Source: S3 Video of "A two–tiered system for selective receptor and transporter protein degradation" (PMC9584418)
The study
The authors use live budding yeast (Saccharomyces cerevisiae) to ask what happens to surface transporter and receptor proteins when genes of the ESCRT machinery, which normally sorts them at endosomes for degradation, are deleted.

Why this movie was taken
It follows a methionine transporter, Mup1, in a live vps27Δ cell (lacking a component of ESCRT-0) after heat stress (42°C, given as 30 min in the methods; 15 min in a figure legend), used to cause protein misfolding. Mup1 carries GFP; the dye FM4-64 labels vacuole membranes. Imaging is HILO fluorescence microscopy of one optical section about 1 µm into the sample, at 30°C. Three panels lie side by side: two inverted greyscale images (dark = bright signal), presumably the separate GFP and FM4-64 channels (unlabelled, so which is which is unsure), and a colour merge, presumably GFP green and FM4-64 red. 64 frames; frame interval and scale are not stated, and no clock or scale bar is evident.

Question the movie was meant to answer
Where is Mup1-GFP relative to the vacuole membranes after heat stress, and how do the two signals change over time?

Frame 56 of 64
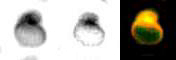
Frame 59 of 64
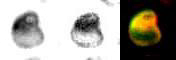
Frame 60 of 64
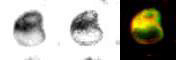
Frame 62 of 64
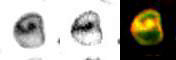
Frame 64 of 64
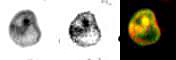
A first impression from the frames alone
The docked boundary appears to open at one edge and pivot on the other as a Mup1-rich hook. Seen: until frame 56 dense Mup1 and FM4-64 span the contact. In frames 58-60 Mup1 thins beside the notch and gathers at the opposite flank. By frame 62 the notch is nearly flat, and the boundary is an arm held at one flank with a dense free end. Known: in wild-type yeast, fusion around the rim of docked vacuoles can internalise the boundary membrane. Inference: in this vps27Δ cell the Mup1-bearing boundary is entering a shared lumen through one-sided opening, an ESCRT-0-independent first step towards clearance. A symmetrical ring-like release would have freed both edges. The lasting loss of the notch after many reversible wobbles argues against simple rocking, but one optical plane cannot exclude it.

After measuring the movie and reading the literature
Fusing vacuoles open at one edge first
In one yeast cell lacking an ESCRT gene, the transporter-bearing wall between two touching vacuoles seems to let go at one edge and swing inside as a flap, a step the authors already show and describe.

What cannot be tested comes first. There is one S3 event, one optical section, no content-mixing marker and no fusion-blocked movie, so the claim that this boundary entered a shared lumen is an inference.

Two vacuoles in a heat-stressed vps27Δ cell sit docked for most of the movie, with Mup1-GFP and FM4-64 bright across their contact. From frame 58 the signal gathers at the left flank, and by 62 it forms an arm with a dense free end. The left/right GFP ratio in the contact band is 0.84-1.16 over frames 1-57, then reaches 1.52 at 59 and 1.36 at 62; FM4-64 rises from a mean of 0.83 to as much as 1.50. GFP near the right edge falls to 0.53-0.67 of frame maximum in 59-64.

Several measurements weaken the reading. The notch is within its earlier range in 58-60 and falls below it only in 61-64, only at the lowest threshold. The GFP ratio is normal again at 64. Most important, the section changed: edge steepness of the small lobe jumps from 0.144 in frames 45-57 to 0.20-0.26 in 58-64. Rotation or refocus of an intact septum therefore keeps about 25%.

I still favour, at about 70%, vacuole fusion that opens at one part of the vertex ring and leaves the boundary as a hinged flap. S2, in vps27Δ under cycloheximide, shows it cleanly: the left end frees at frame 11 while the right stays attached. In S1 (vps36Δ) the right notch is gone at frame 13 and the left only at 14. S4 is ambiguous. That makes 3 of 4 filmed events, all chosen by the authors as fusion events. Dependence on fusion proteins comes from the paper's VAM3 and Gdi experiments, not from this cell.

The finding is not new. Fig 4E prints the same hook and later blob, marked as an intralumenal fragment. The Discussion describes, for these videos, a flap 'connected to the outside membrane on one end and severed on the other side' after partial fusion, and the response to reviewers uses it against microautophagy. The nearest other paper opened, PMC6299085, marks initial fusion sites leading to intralumenal fragments with Hxt3. What remains uncounted in the figures viewed is how often one edge opens first. A rule for which edge is contradicted by comparing S1, S2 and S3. The observation is real, the interpretation is plausible but unproved here, and it restates the authors' own conclusion.

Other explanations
1. Rotation or refocus of an intact boundary (about 25%). For: upper-lobe edge steepness jumps from 0.144 to 0.20-0.26 exactly at 58-64 and the small vacuole's lumen first shows then; the contact had wobbled throughout. Against: the asymmetry leaves the range of 57 frames in both channels; the widths stay constant; S2 shows the same shape without a comparable visible change of focus. Fusion could itself cause the reshaping that brings the lobe into focus (inference).
2. ESCRT-driven microautophagy or invagination of a single vacuole (about 3%). For: similar tubules are described, as the authors concede. Against: ESCRT-0 is deleted and an interface spanned two docked vacuoles beforehand.
3. Display scaling, bleaching or sharpening as sole cause (about 2%). For: apparent per-frame rescaling, noisy late FM4-64, unsharp masking of presented images. Against: within-frame ratios shift in both channels over several frames.

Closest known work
PMC9584418 (source, opened): same movie, same flap, same interpretation.
PMC6299085 (Nat Commun 2018, the nearest other paper; opened by keyword passages; its figures and movies not viewed): Hxt3-GFP on ILFs formed by vacuole fusion in wild-type and vps36Δ cells after heat stress or cycloheximide, with arrowheads at 'initial fusion sites leading to ILF formation'. Different cargo and deleted gene; its Fig 7 legend also lists Mup1 and Ste3 in vps27Δ after heat stress, as micrographs.
Not opened: Wang 2002 (vertex-ring fusion), cited there; Mattie 2017 and McNally 2017, cited for the flap. PMC5507667 seen only as an abstract opening in search results.
Left as new: nothing in the observation or mechanism; only a count of one-sided openings, here 3 of 4 selected events.

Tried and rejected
FM4-64 outline notch and higher-threshold GFP notch: masks open into the dark lumen and jump between about 1 and 15 px. Lower-vacuole width over all frames: the mask fails in some early frames (range 4-33 px), so only f45-57 is compared. Absolute intensities: frames appear individually rescaled. S4 as a repeat: a rod swings away from a bright patch at frames 68-72, but the attached end is unclear. Bright hinge or deeper notch as predictor of the opening side: contradicted across S1-S3.

